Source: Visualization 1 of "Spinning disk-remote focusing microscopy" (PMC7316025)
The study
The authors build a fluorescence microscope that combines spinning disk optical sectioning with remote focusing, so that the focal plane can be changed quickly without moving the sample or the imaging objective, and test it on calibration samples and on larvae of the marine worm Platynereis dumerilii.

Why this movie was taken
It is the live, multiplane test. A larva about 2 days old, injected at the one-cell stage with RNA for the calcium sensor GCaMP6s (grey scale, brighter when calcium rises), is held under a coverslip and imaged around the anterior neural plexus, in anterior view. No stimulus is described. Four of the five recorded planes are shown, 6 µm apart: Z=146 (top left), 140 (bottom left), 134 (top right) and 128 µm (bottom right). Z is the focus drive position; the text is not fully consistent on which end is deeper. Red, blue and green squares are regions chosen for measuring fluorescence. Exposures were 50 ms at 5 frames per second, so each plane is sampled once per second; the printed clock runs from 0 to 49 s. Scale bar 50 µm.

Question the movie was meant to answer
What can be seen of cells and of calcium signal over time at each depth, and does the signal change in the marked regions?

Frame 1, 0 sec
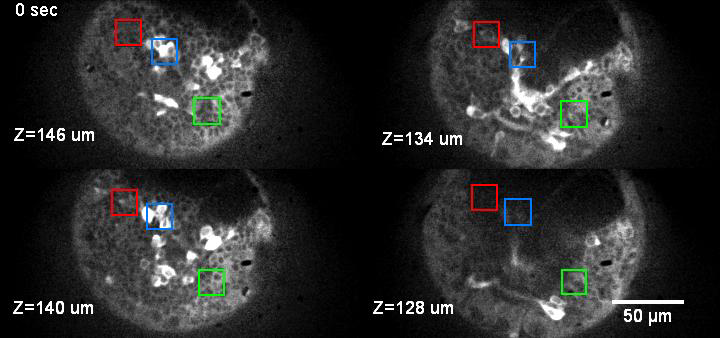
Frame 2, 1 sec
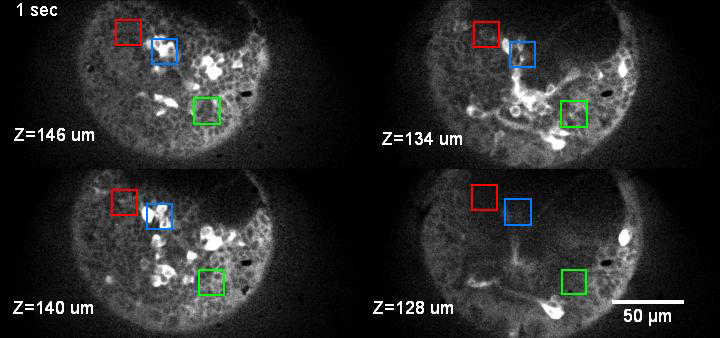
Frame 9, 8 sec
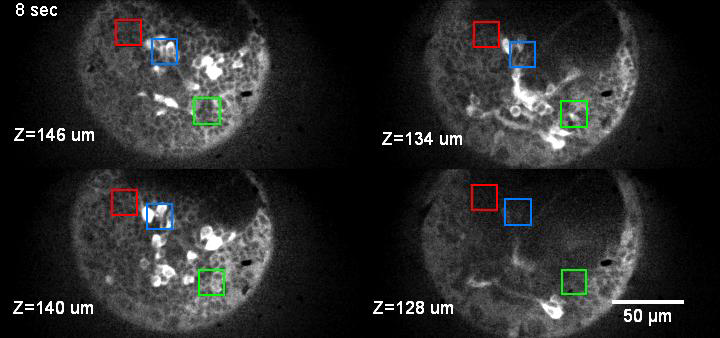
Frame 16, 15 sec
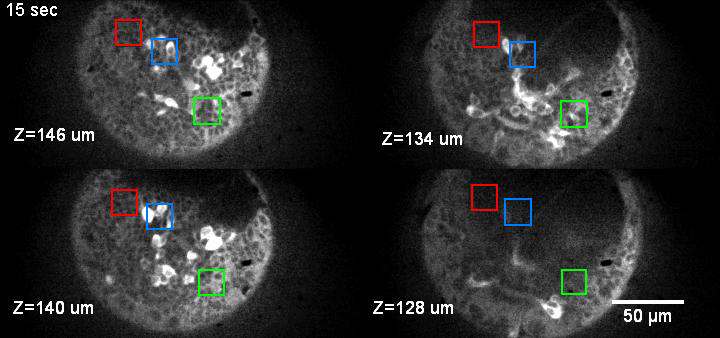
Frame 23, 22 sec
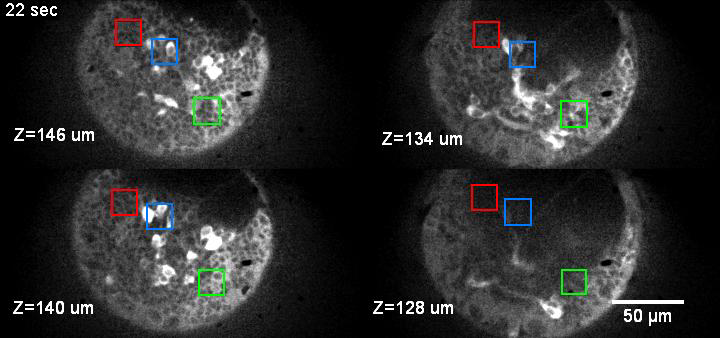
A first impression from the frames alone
Distant cells and plexus strands lose calcium together just after the flank relaxes, as if the recording caught the end of a head-wide event. Seen: between clock 0 and 1 s one flank fills out from a notch. Over the next seconds cells on both sides of the head and parts of the plexus dim at similar rates (about 4 to 7 s) while ordinary tissue holds or gains brightness. The distant cells barely move, so displacement cannot explain them. Known: in this species at this age, contraction and ciliary arrest can be coordinated by head circuits, and the larva has photoreceptors. Inference: a startle-like or spontaneous motor event, or a response to imaging light switching on, raised calcium in a distributed set of cells before frame 1. The onset was not recorded, so the cause is open.

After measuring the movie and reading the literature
A few larval head cells dim as recording starts
As this recording of a two-day-old worm larva begins, one dented flank fills out within a second and a few widely spaced head cells and parts of the nerve plexus lose calcium-sensor brightness over about 15 seconds while surrounding tissue does not, but the start of the event was not recorded and its cause and any link to the dent are untested.

What the cause was cannot be tested here: the film starts after any rise, shows one shape change in one larva, has no calcium-insensitive channel, and does not say when the lamp came on. The paper's two other movies are of fixed larvae.

What is seen is solid but sparse. In the first volume the right flank is dented in all four planes; a second later it has filled out. Over about 15 seconds, 11 of 151 unsaturated bright spots dim by more than a fifth and none brighten that much; later windows starting at frames 18-31 give 1-3. With saturated spots included, the dimming lies at six places: three soma sites away from the flank (blue, red, far left), the flank soma, a right plexus process and the lower midline stem; the central plexus falls as well. Tissue rings around three of the cells stay flat, and the larva slowly brightens, so bleaching and drift do not explain the distant cells. Movement and saturation do distort the flank soma and the right process.

Several measurements go against the first reader's account. 'Head-wide' is too broad. The distant cells are already falling in frames 1-3, while the flank refills, so 'just after it relaxes' is not shown. The lower stem and central plexus start later, near frame 5. Time constants run from 2 to about 12 s, and the red cell's later event falls with a similar 7.7 s constant, so similar rates do not prove a common trigger. One measurement favours a shared start: the three distant somata begin together within about two seconds, once saturation is removed from the blue trace.

Spontaneous activity caught in its falling phase is the likeliest cause: 2-day ciliomotor neurons cycle with a median of 71 s, and the authors call this spontaneous behaviour. A response to blue light is a real rival the first reader only partly considered: ciliary photoreceptors lose calcium under 488 nm, which needs no earlier rise, though that stimulus was stronger and these cells are unidentified. A motor event rests on one coincidence at an age with poorly developed muscle.

Fig 7b plots two of the six places, blue and red; the passages read do not mention the notch or the rest. Its 10 s axis conflicts with the 49 s clock, which the timing diagram supports. The nearest paper opened is PMC5531833; what remains new is a single unexplained coincidence. A useful test would start long after lights-on, with a red reference and many shape changes.

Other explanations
1. Response to blue light starting (about 28%). For: in 36-52 hpf larvae 488 nm stimulation causes prolonged hyperpolarisation of the four brain ciliary photoreceptors, whose GCaMP6s signal is high at rest; the LED was 446-486 nm; distant somata fall from frames 1-3. No earlier rise is then needed. Against: that stimulus put 140-250 times more photons on the cilia than the imaging laser did, RGW and early sensory neurons did not respond to 488 nm, these cells are not identified as photoreceptors, and whether the lamp was already on is not stated.
2. Motor event or startle raising calcium across the head (about 15%). For: the single shape change coincides with the dimming; onsets of the three distant somata are close. Against: n=1; no rise recorded; only 7% of countable spots take part; distant cells already fall between frames 1 and 2 while the flank refills, so 'just after' is not established; at 2 days musculature is described as not yet well developed, and trochophores as lacking a functioning one; startle was described in nectochaetes; the notch could be settling after mounting.
3. Chance overlap of unrelated decays (about 10%). For: three plexus places start later. Against: 11 of 151 spots early against 1-3 in windows at frames 18-31; but there is one early window in one larva, so this is no significance test.
4. Displacement, focus or display artefact (about 2% for distant cells). It does contribute to the flank soma and right process in frames 1-3, and saturation distorts the flank and blue Z=146 onsets. Against for the distant cells: stationary registration, flat rings, falls in 2-3 planes. Bleaching is excluded because tissue brightens.

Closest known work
Nearest: PMC5831533 is not it (an id tried in error, unavailable). PMC5531833 (opened) is nearest for spontaneous activity: 2-day GCaMP6s larvae, coordinated ciliomotor neurons and ciliary band, median cycle 71 s. There cells are identified, cycles repeat and cilia are seen. Left as new here: only the coincidence of a flank dent with dimming at a few unidentified sites, n=1. PMC6019069 (opened): ciliary photoreceptors lose calcium under 488 nm; same species, age and mounting; differs in local identified stimulation. PMC6294549 (opened): vibration-evoked startle in nectochaetes; no stimulus here. PMC5747525 (opened): rhythmic anterior neurons in 2-day larvae after added D-achatin; no peptide here. PMC7017327 (opened): ciliomotor review. PMC12387772 (opened): no match for the words searched. PMC10584369, PMC11412693: abstracts only.

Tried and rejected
'Head-wide': not supported, 11 of 151 countable spots. My first reading that blue Z=146 holds to frame 5: withdrawn, the plateau was saturation. My first count of five or more cells: withdrawn, repeated planes share positions, leaving 4 soma sites. Bleaching or lamp decline: rejected. Drift of distant cells: rejected. Full-length fits of plateau traces gave meaningless tau (e.g. 31076 s) and were refitted from frame 5 or 6. A threshold-based flank-edge trace was too noisy to exclude small later contractions. Small changes elsewhere during the later red event were not separated from general brightening, so that event cannot be called strictly solitary.

